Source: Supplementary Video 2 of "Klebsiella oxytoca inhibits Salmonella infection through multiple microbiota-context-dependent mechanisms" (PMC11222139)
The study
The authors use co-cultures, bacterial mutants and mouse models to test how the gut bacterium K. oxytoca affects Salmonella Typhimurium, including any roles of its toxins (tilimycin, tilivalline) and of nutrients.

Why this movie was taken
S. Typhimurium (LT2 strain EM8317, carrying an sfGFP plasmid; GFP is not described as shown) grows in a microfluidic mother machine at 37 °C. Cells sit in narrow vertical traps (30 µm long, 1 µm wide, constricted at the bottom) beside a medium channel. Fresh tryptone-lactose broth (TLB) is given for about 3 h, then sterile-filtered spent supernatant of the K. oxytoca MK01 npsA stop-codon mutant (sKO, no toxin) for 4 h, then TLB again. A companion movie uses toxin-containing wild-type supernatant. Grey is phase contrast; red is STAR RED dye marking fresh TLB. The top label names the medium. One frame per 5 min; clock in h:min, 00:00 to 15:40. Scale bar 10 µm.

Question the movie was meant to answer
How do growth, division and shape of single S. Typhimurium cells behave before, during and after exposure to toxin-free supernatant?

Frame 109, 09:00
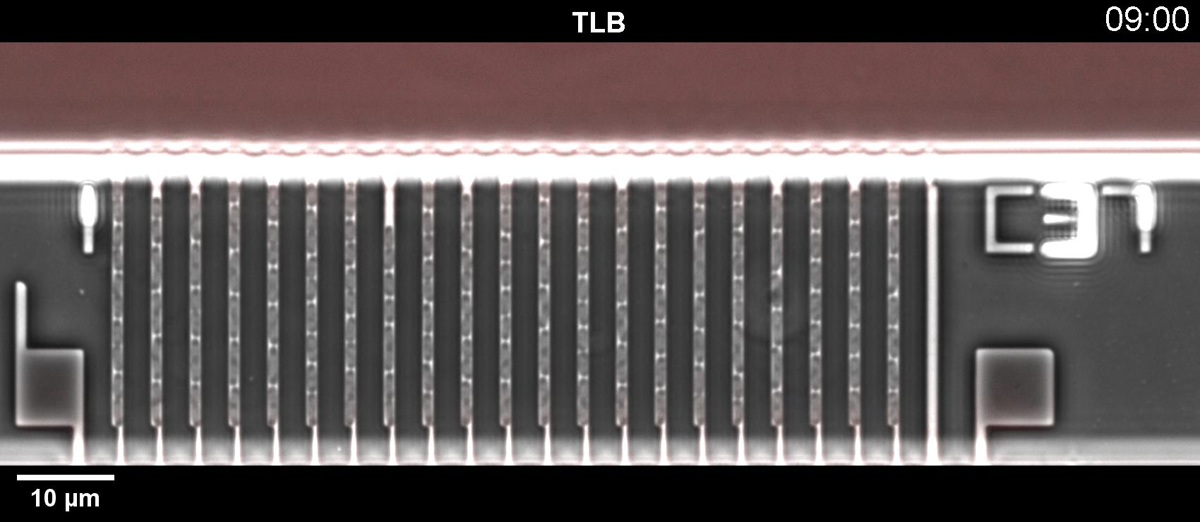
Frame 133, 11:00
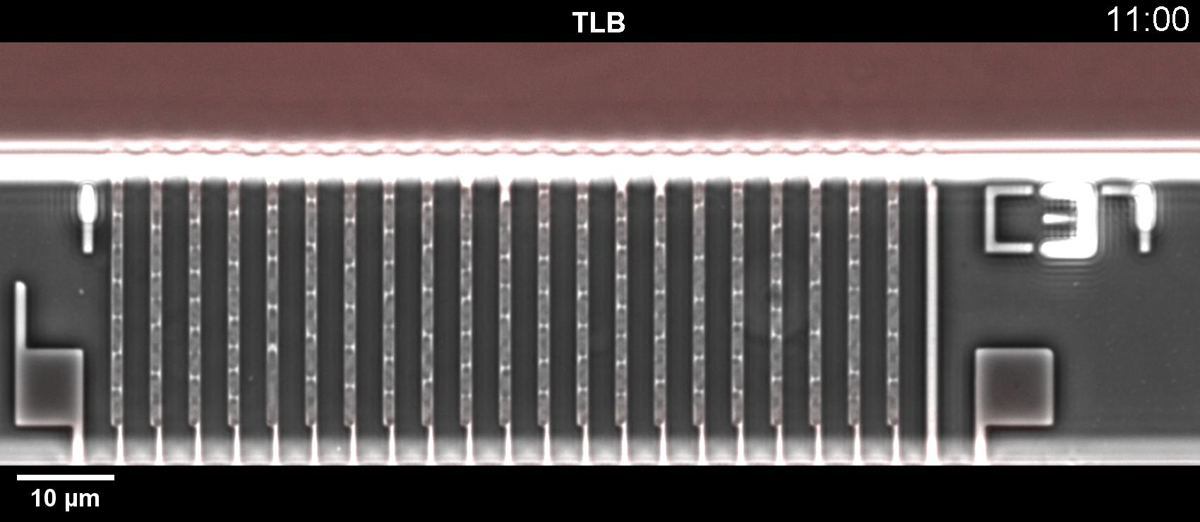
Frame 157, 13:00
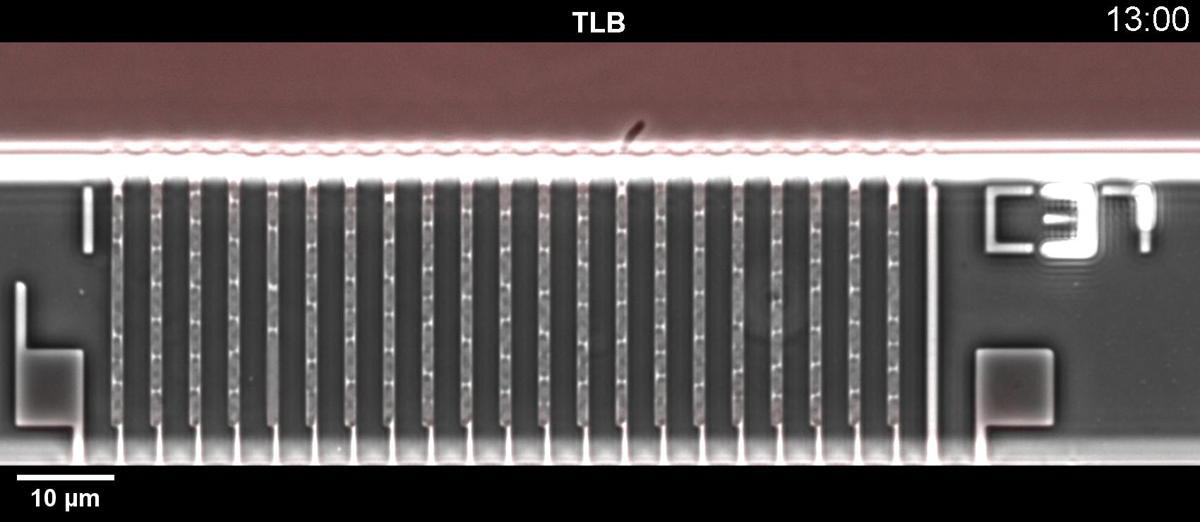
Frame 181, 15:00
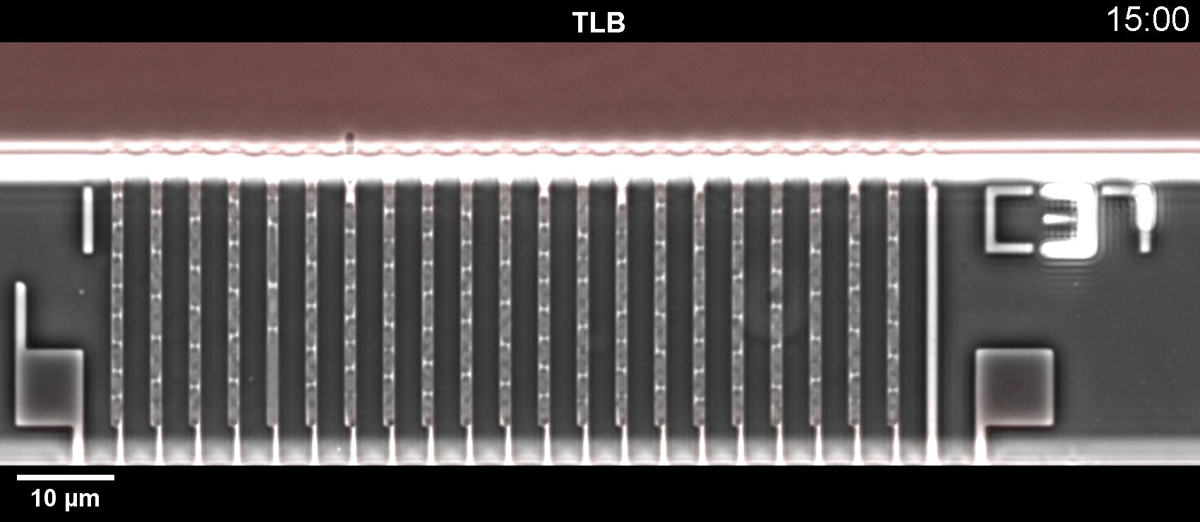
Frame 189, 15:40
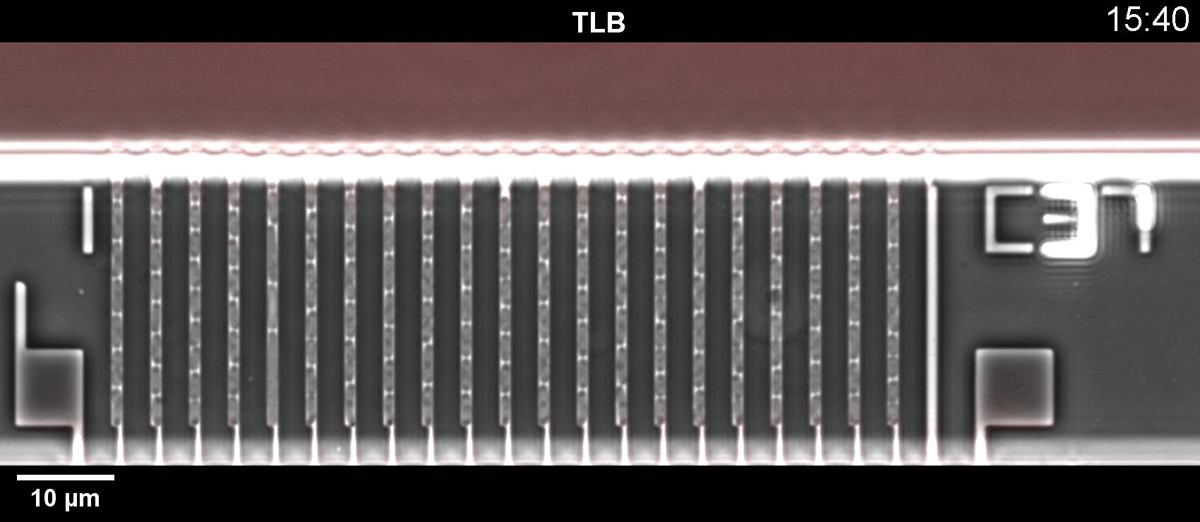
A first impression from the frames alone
Within one clone, a filament and then three inner cells fail, while the outermost cell keeps dividing. Seen: more than two hours after TLB returned, one cell elongates to about 11.5 µm without dividing and is expelled. The mother then elongates undivided and stops near 11:00, and two neighbours stay fixed in length to the end. The outermost cell in the same trap keeps growing and shedding daughters about every 25 min for over four hours. Shared medium and recent ancestry argue against nutrient supply, and the clustering argues against three independent accidents. Inference: a heritable lesion was confined to one branch of the clone. Candidates are DNA damage with SOS division block, prophage induction, or loss of a plasmid (the sfGFP plasmid if selection was present, or a plasmid with post-segregational killing). Plasmid loss is attractive because it would follow descent and spare a plasmid-bearing sister, but nothing in the frames tests it. A single case cannot be tied to the supernatant.

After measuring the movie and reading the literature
Three closely related bacteria stop growing together
In one of 21 narrow traps, the three innermost Salmonella cells, all descended from one cell that had divided about an hour earlier, almost stopped growing together hours after fresh food returned, while their next relative nearer the mouth kept dividing.

One of 21 traps fails after recovery, and it is a single case: three cells of one branch. No file here can tell us the cause, and ancestry cannot be cleanly separated from position, because neighbours in a narrow trap are also relatives.

The event itself is real. A screen for stationary septa flags this trap for 235 min and no other; it flags all 21 during supernatant and none before.

I traced the pedigree by eye and checked it by automatic backward linking. The septum separating the survivor from the arrested cells formed at frame 117; the two septa inside the arrested group formed at 122 and 126. The three arrested cells are therefore all the offspring of the mother as she was after frame 117, and the survivor belongs to the next branch out. This meets the reader's test that failing cells be closest relatives. The filament is outside this branch: its sister, the mother, divided normally three times afterwards. Long undivided cells also occur before any supernatant, in this movie and in the toxin movie, so I drop the filament from the story.

The branch was sick before it stopped. At frames 126-132 it grew at 1.09/h, against 1.54+/-0.05 in the 20 other traps. The mother slowed first and never divided again; her centre became paler than in any of 18 other measured mothers. One neighbour stopped near frame 132, the other crept on until about 139. The stop was not absolute: the mother later gained about 2 um. No cell burst.

Methods state that all media held 100 ug/ml ampicillin and that the GFP plasmid carries the resistance, so plasmid loss is a fair suspect. Against it, there was no bulging or lysis, one cell stopped at 4.4 um, and the branch had grown only about fivefold, diluting inherited enzyme little. GFP was not recorded. Productive prophage induction fits badly with intact cells. Loss of the virulence plasmid is possible, but one of its toxins is reported inactive. My first choice, at about 0.35, is an internal chromosome or lethal genetic fault, by inference. Damage spreading from the closed end (about 0.25) is the main rival: mother-first slowing and inner-before-outer stopping fit it as well.

The paper reports regrowth after toxin-free supernatant and has no category for late failure. The nearest paper I opened follows growth decline after induced loss of a resistance gene; plasmid addiction and light-damaged old-pole lineages are related. What remains new is one unexplained, unmarked instance. It says nothing about the supernatant.

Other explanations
1) Position: damage or leakage spreading outward from the closed end. For: the arrested cells are exactly the three innermost, M slows first, D1a stops before D1b, and the M/D1a junction changes at the same time. Against: walls look unchanged; 0 of 20 other traps. ~0.25.
2) Loss of the GFP/ampicillin-resistance plasmid. Methods: 100 ug/ml ampicillin in all media, ApR plasmid. For: follows descent and spares a plasmid-bearing relative. Against: filamentation then bulging and lysis is expected, none seen; D1a stops at 4.4 um; the branch grew only about fivefold from frame 118 to 133 (about 3.2 to 17 um), diluting inherited enzyme little. Untested: GFP not recorded. ~0.12.
3) Old-pole ageing or accumulated damage. For: mother first. Against: the two neighbours come from her sister's division; the other 20 mothers keep cycling. ~0.1.
4) Killing after loss of virulence plasmid pSLT. For: arrest without lysis; VapBC2 helps maintain pSLT. Against: CcdB of pSLT is reported inactive (PMC5065971, SL1344 derivative); no evidence of loss. ~0.07.
5) Prophage induction: lysis expected, none seen. ~0.05.
6) Delayed supernatant effect: 1 of 21 traps, 4 h after TLB returned, after many normal divisions. ~0.05.
7) Imaging artefact: excluded (single trap, neighbours normal, no duplicated frames).
Three independent accidents: unlikely, since 0 of 20 other traps has even one such arrest.

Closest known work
Nearest, opened: PMC9090333. E. coli in a mother machine after induced deletion of a resistance gene under chloramphenicol: growth declines over 5-7 generations and 62.7% (163/260) of deleted lineages stop. Same: an inherited fault ends growth under drug. Differs: induced, chromosomal, different drug, slower.
Opened: PMC10899753, single-cell post-segregational killing after plasmid loss (filamentation, SOS, growth arrest); engineered E. coli with markers.
Opened: PMC6532838, old-pole E. coli lineages arrest under strong light damage while new ones continue; dose-driven, here the arrested group includes younger cells.
Opened: PMC5065971, pSLT maintenance in bulk assays.
Not opened: PMC3527273 (lineage context of survival under streptomycin).
Left as new: only one unexplained spontaneous instance, with its pedigree, in S. Typhimurium. My searches found no identical report, but they cover only titles and abstracts in the open literature.

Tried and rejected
Red dye as a sign of membrane damage: trap 5 is no redder than others. Texture SD as a death marker: arrested and living cells overlap. Long-cell screen: hits at x=776 coincide with a fixed dark mark; long cells at x=350 and x=116 later divide. Filament as part of the arrested branch: rejected by pedigree. 'All fixed in length': rejected for M and D1b. Link to supernatant: 0 events in 3 h before against 1 in 8.7 h after is uninformative.

